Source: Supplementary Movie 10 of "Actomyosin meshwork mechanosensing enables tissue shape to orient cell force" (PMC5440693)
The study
The authors film living Drosophila embryos during gastrulation, when sheets of epithelial cells change shape. They use genetic changes to embryo or tissue shape, laser cutting and computer simulation to ask what affects how cells organise actomyosin and direct force. They also compare two tissues, the ventral furrow and the posterior midgut (PMG), which use the same signalling pathway.

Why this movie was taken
It is the live view of the PMG region, at the dorsal posterior end of the embryo, for comparison with the ventral tissue. Gap43::mCherry (magenta) marks plasma membranes and so cell outlines; sqh::GFP (green) marks myosin II; overlap looks white. No RNAi or other treatment is stated for this movie. Single panel, maximum intensity projection of both channels from confocal stacks. The printed clock runs from 0 to 21 min over 52 frames, so roughly 25 s apart if evenly spaced. No scale bar is visible in the first and last frames; the exact viewing orientation is not stated.

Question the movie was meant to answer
How do cell outlines, tissue surface shape and myosin signal change, if at all, in the posterior region over this period, and where?

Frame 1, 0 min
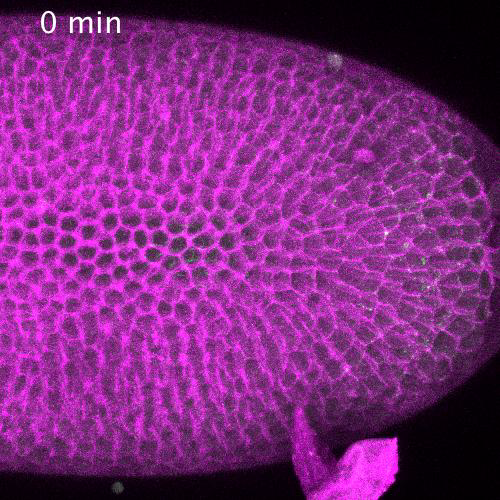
The posterior midgut (PMG) primordium looks poised to fold, with myosin only beginning to gather in its cells. Gap43::mCherry outlines a still continuous single-layered epithelium over the smooth, convex posterior end of the embryo, with no pit or crease. From other work, terminal Torso signalling patterns this cap and switches on the secreted ligand Fog. Fog acts through G-protein-coupled receptors, Concertina (Gα12/13) and RhoGEF2 to activate Rho1, whose kinase ROCK activates myosin II. Myosin then pulls on apical actin coupled to adherens junctions, shrinking cell apices so that the sheet bends inward. The ventral furrow uses the same pathway but contracts mostly across one axis, so the movie asks what pattern of force and shape arises in this differently shaped tissue.

For now, sqh::GFP appears as sparse, weak puncta, mostly in cells near the posterior pole, consistent with early apical recruitment; I see no connected meshwork. Cell outlines there remain fairly broad, without a tightly constricted cluster. The more anterior cells in the close-up have rounded profiles with thick membrane signal between them and little myosin, apart from faint specks in a few. Narrow outlines on the flanks may partly reflect projection of a curved surface, so I would not yet read them as tension.

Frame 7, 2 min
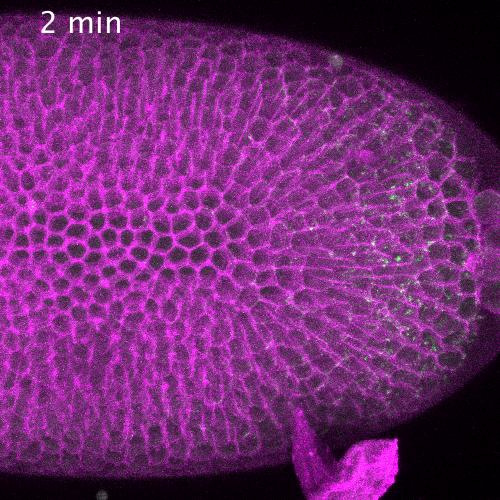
The PMG primordium is now switching on apical contractility across a broad cap of cells. Within about two minutes sqh::GFP puncta become steadily brighter and more numerous, appearing on both sides of the midline, which fits Rho1/ROCK activation spreading through the patterned field. The puncta remain separate, mostly within cell apices, so myosin is probably gathering into medioapical foci that do not yet form a supracellular meshwork. The posteriormost cells keep wide apices.

Cells in and just anterior to this patch now look narrower and drawn out along the head–tail axis, suggesting early pulling on neighbours, though surface curvature could contribute. The outlines also shift slightly anteriorly, while rounded cells, probably pole cells, come further into view at the posterior edge; early tissue movement or slight embryo rotation could explain both.

Dorsal cells further forward lose their few myosin specks and show crisper outlines without constricting, so sustained recruitment is confined to the posterior. No pit has formed.

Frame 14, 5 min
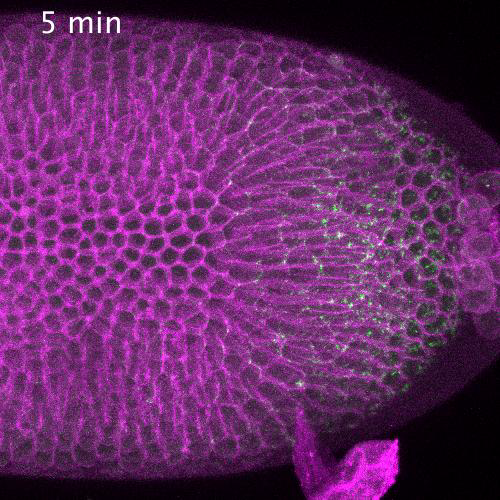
The PMG primordium is now contracting strongly enough to draw in the epithelium around it. The posteriormost cells move headward, while cells just ahead of the myosin patch move the opposite way, toward the pole, even as dorsal cells further forward still slide slowly headward. Flank cells move toward the midline too. The patch therefore shortens by about a quarter along the head–tail axis and narrows by about a tenth across it, while tissue between it and the dorsal cells lengthens by nearly a fifth, which fits the long files of drawn-out cells there. Embryo rotation would not give such opposed movements, though surface tilt may exaggerate the strain.

Myosin foci brighten and multiply, and the posteriormost cells now carry clear spots and short strands inside their outlines, supporting medioapical recruitment. Their apices shrink only about 10%, whereas cells just in front look smaller and crowded where foci are densest, so constriction is uneven along the head–tail axis. The myosin front advances headward although cells under it move toward the pole, so more anterior cells are probably accumulating myosin.

The posterior surface also starts to change: epithelium on both sides of the pole draws back from the embryo outline, probably flattening, as described for the early posterior plate (PMC4636290). No pit is visible.

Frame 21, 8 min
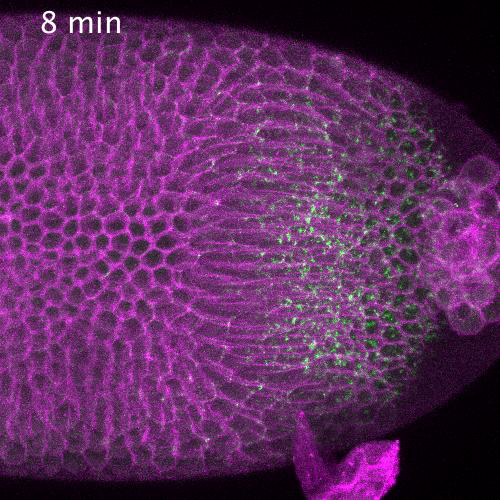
The PMG primordium keeps contracting along both surface axes. Over this interval it shortens by roughly another quarter head to tail and narrows by about 17% as flank cells move to the midline. Cells just ahead of the patch still move toward it, while dorsal cells further forward slide headward about twice as fast as before, so the tissue between lengthens by over a quarter. The dorsal cells hold their shape and stay nearly myosin-free, so they are probably carried; the PMG cannot simply be pushing them, because the tissue linking them to it is lengthening. Yolk flow or folding elsewhere might move them. Debris outside the embryo stays nearly fixed, which argues against stage drift.

Myosin foci become brighter and denser in a broad band across the midline. At the midline the front again advances further than the tissue beneath it, so recruitment must contribute more than transport there. The posteriormost cells keep open outlines, but their apices shrink by nearly a fifth, so constriction is catching up with recruitment. Some carry myosin in short arcs around a clear centre. Medioapical rings are reported in this tissue (PMC7054018), but I cannot resolve complete rings here, nor a continuous supracellular network.

Epithelium beside the pole stays drawn back from the outline, consistent with a flattened posterior surface, and pole cells crowd over it. No pit is evident.

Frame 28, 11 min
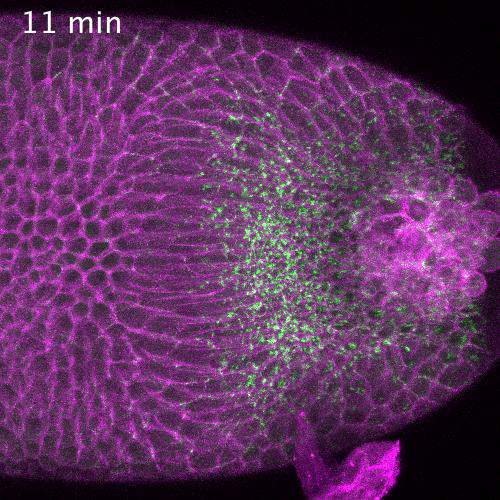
The PMG primordium now moves headward as a whole while still shrinking, and its posterior part is probably beginning to sink. Myosin foci have multiplied into a dense band of small, closely packed apices whose outlines are hard to resolve, which fits widespread apical constriction, though a linked supracellular network remains unproven. The open-apexed posterior cells lose about a quarter of their apical area by 10 min, then largely disappear as the pole cells close in and partly cover them. The remaining strip is dim, which suggests an early depression, although no clear lip or pit is visible.

Tissue converges from behind and from both flanks: the patch shortens by about a quarter and narrows by nearly a fifth. That is contraction along two axes, stronger head to tail, and differs from the mainly one-axis ventral furrow. Cells on the posterior flanks also look elongated toward the patch, which may be stretch or tilting of columnar cells.

The pole cells and posterior epithelium advance about one and a half times as far as the dorsal cells, speeding up late, whereas cells just ahead of the patch lag far behind. At the midline the tissue accounts for about three quarters of the myosin front's advance; on the flanks recruitment contributes more. Beside the pole, myosin-bearing epithelium swells back out to the embryo outline it had left.

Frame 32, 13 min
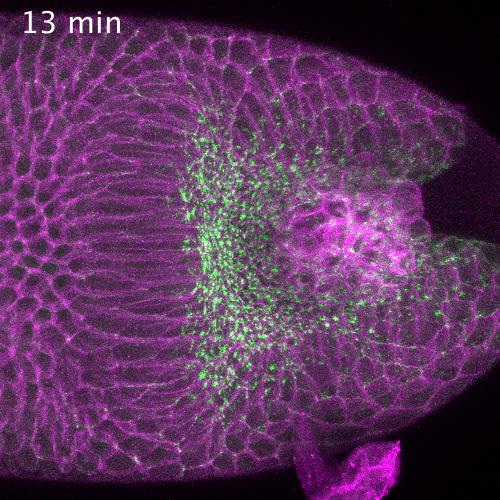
The posterior midgut (PMG) is now changing from a contracting, flattened cap into a cup. The pole cells move headward about twice as far as the dorsal cells, fastest toward the end, while epithelium on both flanks bulges behind them, leaving a notch between two rounded lobes. Midline tissue is therefore probably being drawn forward and inward with the pole cells it carries, although posterior surface sloping below the imaged depth could exaggerate the notch.

The myosin-rich field shortens between its front and the pole cells to roughly half its earlier length, and its ragged anterior edge becomes compact and fairly straight. This fits continued constriction plus tissue turning inward. Cells ahead form long, straight, parallel outlines with little myosin. The tissue there is lengthening as the dorsal cells draw ahead of it, but each outline is now so long and thin that it may be a whole columnar cell tilted toward the patch rather than a stretched apex. Flank cells elongated toward the pole cells are open to the same doubt. Flank tissue does keep moving toward the midline, which is firmer evidence for pull along several directions. Myosin foci extend more weakly along both flanks, but a continuous supracellular network still cannot be traced.

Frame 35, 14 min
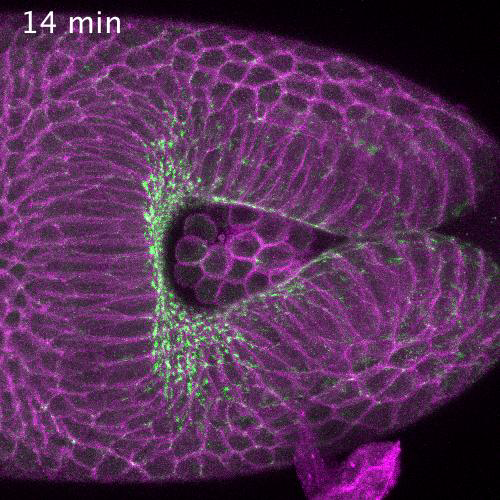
The PMG has become an open pocket that is swallowing the pole cells. Its constricted floor has probably turned inward below the imaged depth, because the broad myosin field behind the anterior front narrows at the midline to a thin strip bordering a dark lumen. The pole cells advance headward a little over twice as far as the front. Their overlapping pile then resolves into single round outlines, as expected if they sink with the floor and fewer layers are imaged.

The flanking lobes converge and touch behind them, narrowing the posterior opening. Myosin now lines both side walls at their lumen-facing, apical ends; its near-continuous look may come from viewing the surface edge-on, so it does not prove a supracellular cable. Elongated cells fan out from these walls with one end on the lumen, so much of the flank elongation is probably columnar cells tilted into side view rather than stretch. The long outlines ahead of the anterior lip have a similar spindle shape and also end on the myosin-lined edge, so many of them are probably leaning columnar cells too. They keep moving headward.

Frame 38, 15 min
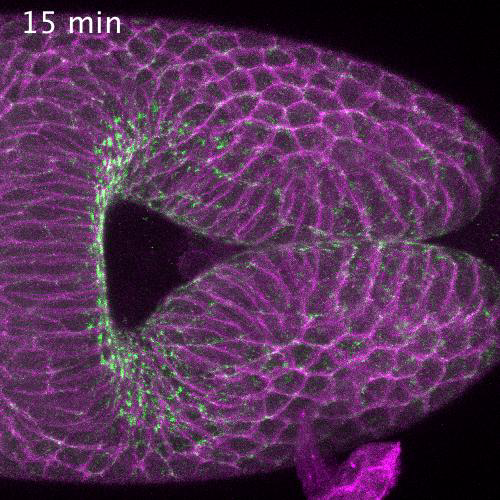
The PMG pocket is deepening, and its floor has carried the pole cells below the imaged layers. The pole cells dim and drop out steadily, those nearest the head first, until one faint outline remains near the posterior corner. While visible they advance at about the pace of the anterior lip, no longer outrunning it, so their movement is now probably mostly inward. That order suggests the floor sinks deepest toward the head, though the cells' original stacking could also explain it.

The anterior lip travels steadily headward, and its midline myosin band thins to a narrow rim. Contractile apices there have probably rolled inside and out of view rather than lost myosin, since dense foci persist at both lateral corners. The flanking lobes meet along a longer seam, shortening the opening from behind while its width holds or slightly increases. The mouth therefore closes unevenly, unlike a shrinking ring. Flank surface cells also approach the midline, many with open apices and little myosin, so they are probably drawn in passively.

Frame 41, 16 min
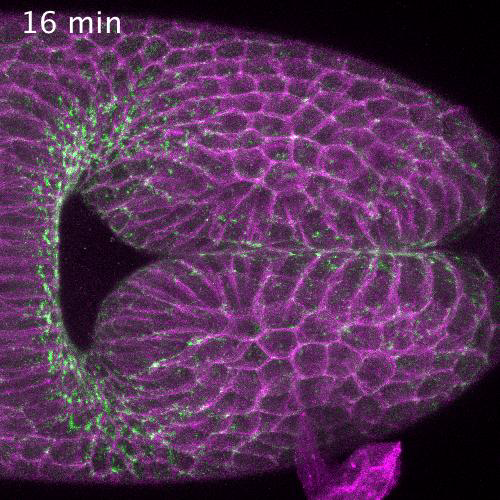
The PMG pocket is being covered from behind while its whole mouth travels headward. The line where the two lobes meet extends forward nearly twice as far as the anterior lip moves. Open-apexed cells on the lobes also outrun the lip, by about 40% on average and by more beside the seam, so most of the seam's advance is transport of the lobes and only a small remainder can be new contact as they roll together. The mouth shortens along the head–tail axis but widens by about a quarter from side to side, changing from a triangle toward a crescent, which argues against purse-string closure. The last visible pole cell drops out early.

Myosin foci now form a looser band one or two cells deep just ahead of the lip, where previously they hugged the rim. These foci appear as a separate row beyond the rim, in tissue that carried little myosin before. Contractility may therefore be recruiting more anterior cells as earlier ones roll inside; a mechanical relay between cells has been reported in the PMG (PMC7054018). A flatter view of the lip could also reveal them. Dense foci persist at both corners, where flank cells converge in curved files, consistent with continued pull there.

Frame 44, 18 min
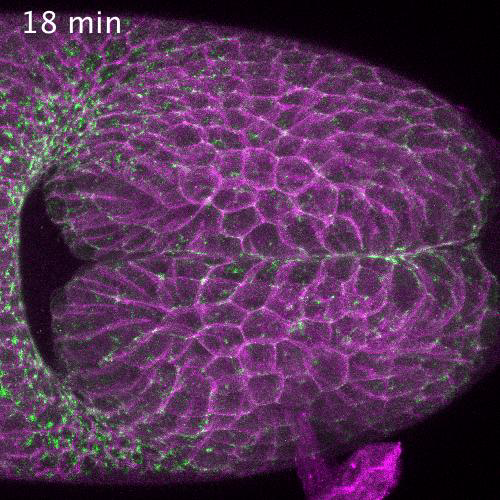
The PMG pocket keeps travelling headward while the lobes behind it slide over its mouth. The seam between the lobes advances about 1.6 times as far as the anterior lip, so the mouth shortens, and it continues to widen into a curved slit. Lobe cells beside the seam move nearly as far as its front, so most of this advance is transport, with limited new contact. The seam also lengthens at its posterior end as the notch there fills, even though cells beside the notch move headward; tissue must therefore be arriving from around the pole, though lobes coming together could contribute. Myosin along the seam is brightest toward the pole.

Open-apexed, low-myosin cells now border parts of the seam where side-on columnar cells lay before, consistent with inner wall cells turning inward or below the imaged layers and outer epithelium being drawn in.

Ahead of the lip, myosin foci now cover a broader area, especially on the flanks, and several lie inside cells with still-open apices. This strengthens the case for recruitment spreading into more anterior cells before they constrict, although changing surface tilt may add to it. The fainter myosin line along the anterior seam probably marks apposed apical surfaces and does not establish a contractile cable.

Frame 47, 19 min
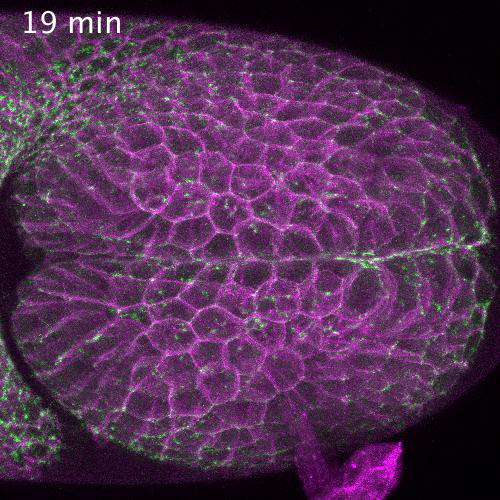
The lobes behind the PMG pocket are now overtaking its anterior lip, narrowing the mouth to a curved slit. The open-apexed lobe cells advance at a nearly constant pace, while the lip, which has been slowing, covers only about two thirds as much ground before its midline part leaves the field. These cells keep their shape and carry little myosin, so they are probably pushed or carried. The seam's front advances about as far as they do, so its forward movement is almost all transport.

The posterior outline stays put while its notch fills and cells stream away from it, so replacements probably come around the pole. Germband extension, which other work shows wrapping around the posterior pole onto the dorsal side (PMC13060839, preprint), is a likely contributor; rolling could add to it.

In the second half of the interval, a cleft opens along one flank, separating the lobe from myosin-rich cells in front, while the opposite corner stays pinched with dense foci. The fold is therefore spreading laterally, although slight embryo tilt could explain the asymmetry.

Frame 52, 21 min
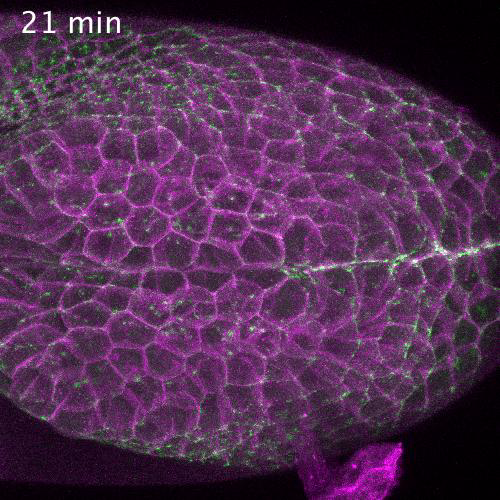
The posterior midgut pocket has now been carried out of the field, and epithelium arriving around the posterior pole takes its place. The last of the mouth leaves headward early in the interval. Open-apexed lobe cells follow steadily with little change in shape or myosin, so they are still probably being transported rather than constricting. The cleft along one flank grows, then stays open.

Cells near the pole advance about 70–80% as far, so the tissue between lengthens by roughly a tenth along the head–tail axis. Germband extension probably contributes, but narrow outlines at the edge also open into broad polygons as the curved surface comes into view, which would exaggerate the lengthening.

The bright myosin line at the pole end of the seam, already in view, lengthens as more of it emerges from around the pole, and it travels headward with the neighbouring cells. It is probably the ventral midline, where the ventral furrow closed. In that case the posterior part of the seam is pre-existing midline carried dorsally rather than contact newly made between the lobes. The movie does not show the ventral side, so this remains inference.

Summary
The posterior midgut (PMG) primordium folds by apical actomyosin contraction, known from other work to be driven by Fog, Rho1 and ROCK. At 0 min the epithelium is smooth and convex, with sparse sqh::GFP puncta. Myosin foci multiply across a broad posterior cap from 2 to 8 min. From about 2.5 min tissue converges on this cap: cells behind it move headward, cells just ahead move toward the pole, and flank cells move to the midline, while tissue further ahead lengthens. Epithelium beside the pole draws back from the embryo outline (3–8 min), probably flattening. By 11 min apices in the cap are small and crowded and the whole cap moves headward. Between 13 and 14 min the sheet becomes an open pocket holding the pole cells, with myosin along its anterior lip and walls. The pole cells drop below the imaged layers by about 16 min. The lobes behind the pocket outrun its lip, so its mouth becomes a curved slit. By 21 min it has left the field, replaced by open-apexed, low-myosin epithelium. Germband extension probably drives much of this late transport, though embryo rolling could contribute.

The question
The movie answers this partly. Myosin builds in a posterior dorsal cap (0–11 min), the surface flattens (3–8 min) and becomes a pocket (13–14 min), and the pocket moves headward (14–21 min). Dorsal cells further forward stay nearly myosin-free early on. Between 2.5 and 11 min the myosin field contracts along both axes: about a quarter head to tail in each successive interval of about 3 min, and about 10%, 17% and 19% across. This is two-axis contraction, stronger head to tail, unlike the mainly one-axis ventral furrow. Posteriormost apices lose over 40% of their projected area by 10 min. Many long outlines ahead of the lip and on the flanks are probably columnar cells seen side-on, so they are weak evidence for stretch. Projection and curvature bias these strains, the floor is lost from view, and myosin connectivity is unresolved: medioapical rings are reported in this tissue (PMC7054018), but only partial arcs are visible here. Tension is not measured.

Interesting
First, the posteriormost cells hold medioapical myosin by 5 min but still have fairly open apices at 8 min. They may need stronger junctional coupling, or be resisted by neighbours or pole cells. The lag is moderately certain; its cause is a guess. Track apical area and myosin in flattened 3D surfaces, with E-cadherin labelled and in embryos lacking pole cells.

Second, the myosin front moves headward faster than, or even against, the tissue beneath it (2.5–8 min), and new foci appear ahead of the lip at 16–18 min, some in open cells. Contractility probably spreads to new cells, perhaps through a mechanical relay as reported elsewhere (PMC7054018). I am fairly sure of the early spread and moderately sure of the late one, since surface tilt could expose existing foci. Track single cells, and block invagination by laser cutting or inhibit ROCK locally.

Third, a bright myosin line comes into view at the pole end of the seam by about 18 min and lengthens to 21 min. It may be a tensile ventral midline left by furrow closure, and the seam's advance is mostly transport rather than zippering. The transport is measured; the line's identity is uncertain. Label mesectoderm with a single-minded reporter, follow it by light-sheet imaging, and measure recoil after cutting the line.

